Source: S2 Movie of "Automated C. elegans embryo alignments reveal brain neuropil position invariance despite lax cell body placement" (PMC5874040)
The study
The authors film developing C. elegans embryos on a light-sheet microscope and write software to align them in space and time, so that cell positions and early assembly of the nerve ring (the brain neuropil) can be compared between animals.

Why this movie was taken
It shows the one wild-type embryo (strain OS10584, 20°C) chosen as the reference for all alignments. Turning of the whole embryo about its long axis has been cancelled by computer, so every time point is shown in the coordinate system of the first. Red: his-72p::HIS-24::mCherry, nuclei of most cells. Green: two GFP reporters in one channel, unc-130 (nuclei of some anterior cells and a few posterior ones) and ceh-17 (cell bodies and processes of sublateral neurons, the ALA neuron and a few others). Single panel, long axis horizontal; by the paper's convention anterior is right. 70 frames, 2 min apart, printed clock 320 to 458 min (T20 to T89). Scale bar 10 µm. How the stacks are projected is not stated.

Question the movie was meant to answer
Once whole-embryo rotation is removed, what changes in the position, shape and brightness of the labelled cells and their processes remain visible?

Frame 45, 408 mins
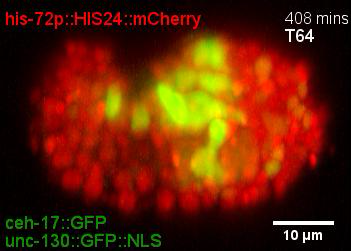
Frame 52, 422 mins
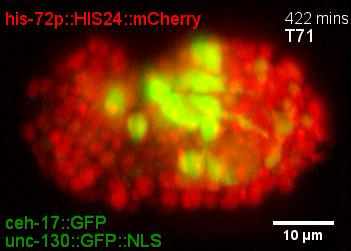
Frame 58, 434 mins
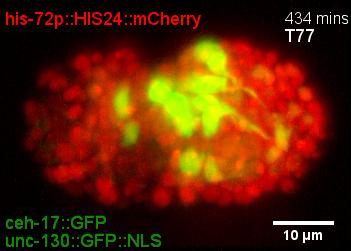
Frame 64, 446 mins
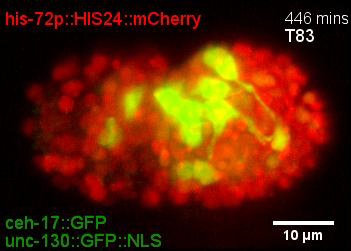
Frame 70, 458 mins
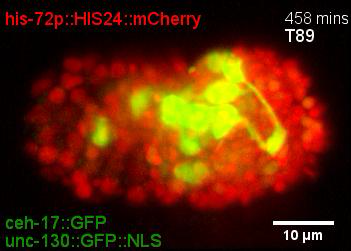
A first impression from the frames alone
A GFP cell develops a tailward point before moving about 5 µm tailward: possible active migration. Seen: around 430 min the cell acquires an angular corner on its posterior-dorsal side, becomes irregular with a tailward point at about 442 min, moves tailward past its partner, then compacts and brightens by 450-458 min. The notes attribute the motion to tissue flow or twisting. Established knowledge: some embryonic neurons and mesodermal cells migrate long distances along the body near this stage. Inference: a tailward protrusion preceding the displacement, followed by rounding up, resembles a migrating cell. Dorsal surface nuclei also slide tailward, so passive transport remains a strong alternative.

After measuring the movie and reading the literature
Tailward-sliding cell: crawling or carried is unresolved
A labelled body cell slides about 6 µm tailward in both embryos filmed, but a clear point ahead of the movement is not established in either, and these flattened movies cannot tell whether the cell crawls or is carried by the folding body.

The test that would settle this, comparing the cell with neighbours at its own depth, cannot be run because the movies are projections. The nearest substitute went against simple carriage: texture within 3.3 µm of the moving cell shifts only -16 to +11 px, while the cell moves -36 px. Those patches mix depths, so this is not proof of crawling either.

What is seen: in 2 of 2 embryos the cell slides tailward, 5.9 µm in the reference and about 6.6 µm in the S3 test embryo, which starts about 8 frames earlier. The uncorrected S1 movie of the reference shows the same, so rotation correction did not create it. The partner cell moves 3.5 µm the opposite way, so 'passing' is a two-sided shear.

The shape claim is weaker. In the reference a corner appears at 428-434 min. It is visible by eye, strong in S1, but in S2 only at a low contour, and absent at half-maximum in S2 and in the S3 copy. The clear point at 442 min comes after 54% of the path, with 0.3 µm asymmetry by one method and almost none by another, while the cell is 40% dimmer. The final brightening mostly restores the starting level. In the test embryo the cell stays oval during most of the move (solidity 0.95-0.97 by the second method; saturated channel), and its brief bulge comes late. Thus a clear leading point is found in 0 of 2 embryos.

For passive carriage: the whole posterior half swirls as the tail folds, with dorsal nuclei sliding 33 px tailward and ventral ones roughly 33 px headward. But the nuclei that match the cell lie 5-8 µm dorsal of it, not beside it. I put mainly passive movement at about 60%, mainly active movement at about 30%.

Identity is inferred. The paper lists DB5 and DA8 among ceh-17-labelled cells, but also four posterior unc-130 nuclei, and no figure viewed names these cells.

Both explanations have precedents: in later embryos ALA and AIY are dragged whereas CAN outruns its neighbours, and nerve-cord progenitors migrate and rearrange at bean to 2-fold. The most relevant cited paper could not be opened. What is left as new is one cell's trace and a transient outline, cause untested.

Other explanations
(a) Active migration or nerve-cord cell rearrangement as the main cause, about 30%: supported by the excess of about 20-45 px over nearby projected texture, by the strong S1 corner, and by known posterior migration and convergent extension of nerve-cord motor-neuron progenitors at bean to 2-fold; against: oval test-embryo cell, 0 of 2 clear leading points, equal surface flow. (b) Early neurite outgrowth as the cause of the corner, about 5%: point is lost by frames 66-70. (c) Depth, scatter or overlap shaping the outline, likely contributory: dimming at the same frames; cannot explain displacement. (d) Rotation-correction artefact: rejected, uncorrected S1 shows it. (e) Twitching blur: unlikely since the authors restrict alignment to before twitching, but I did not measure it. (f) CAN migration: CAN is not in the paper's reporter list; not excluded by lineage.

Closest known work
PMC4764590 (opened, passages), nearest: in elongating, twitching embryos ALA and AIY move with neighbouring seam nuclei ('dragged') while CAN outruns them. Same question and comparison; different cells, later stage, 3D untwisted. PMC12393719 (opened, passages): DD/DA/DB order is largely established bean to 2-fold, with posterior progenitor migration and convergent extension; measured at L1. It cites Shah 2017 (PMC5469364), which I tried to open and could not, so its live-imaging content is unchecked. PMC5874040 (opened, source). Left as new: only a single-cell trace and transient outline for an unidentified body cell, cause unknown. Seven topic searches plus one on ceh-17 found no such trace; not proof of absence.

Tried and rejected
Local-neighbour flow test run in response to review: went against passive carriage, so its probability was cut from 80% to 60% and the verdict changed from 'not supported' to 'cannot tell'. Its positive control (green patches) recovered both cells' known tracks. Earlier grid flow: interior -11 to +14 px, low minimum correlations. Ventral-edge patches are also weakly correlated (down to 0.41), so +33 px is approximate; dorsal patches are better (0.81-0.97). The two-cell tracker failed in S1 (jumped to the head cluster); S1 was read at fixed centres and by eye. S1 and the test channel reach 255, so brightness there was not interpreted. Red crop in a check overexposed, replaced by a check. No histone channel exists for the test embryo, so its neighbour flow could not be tested.

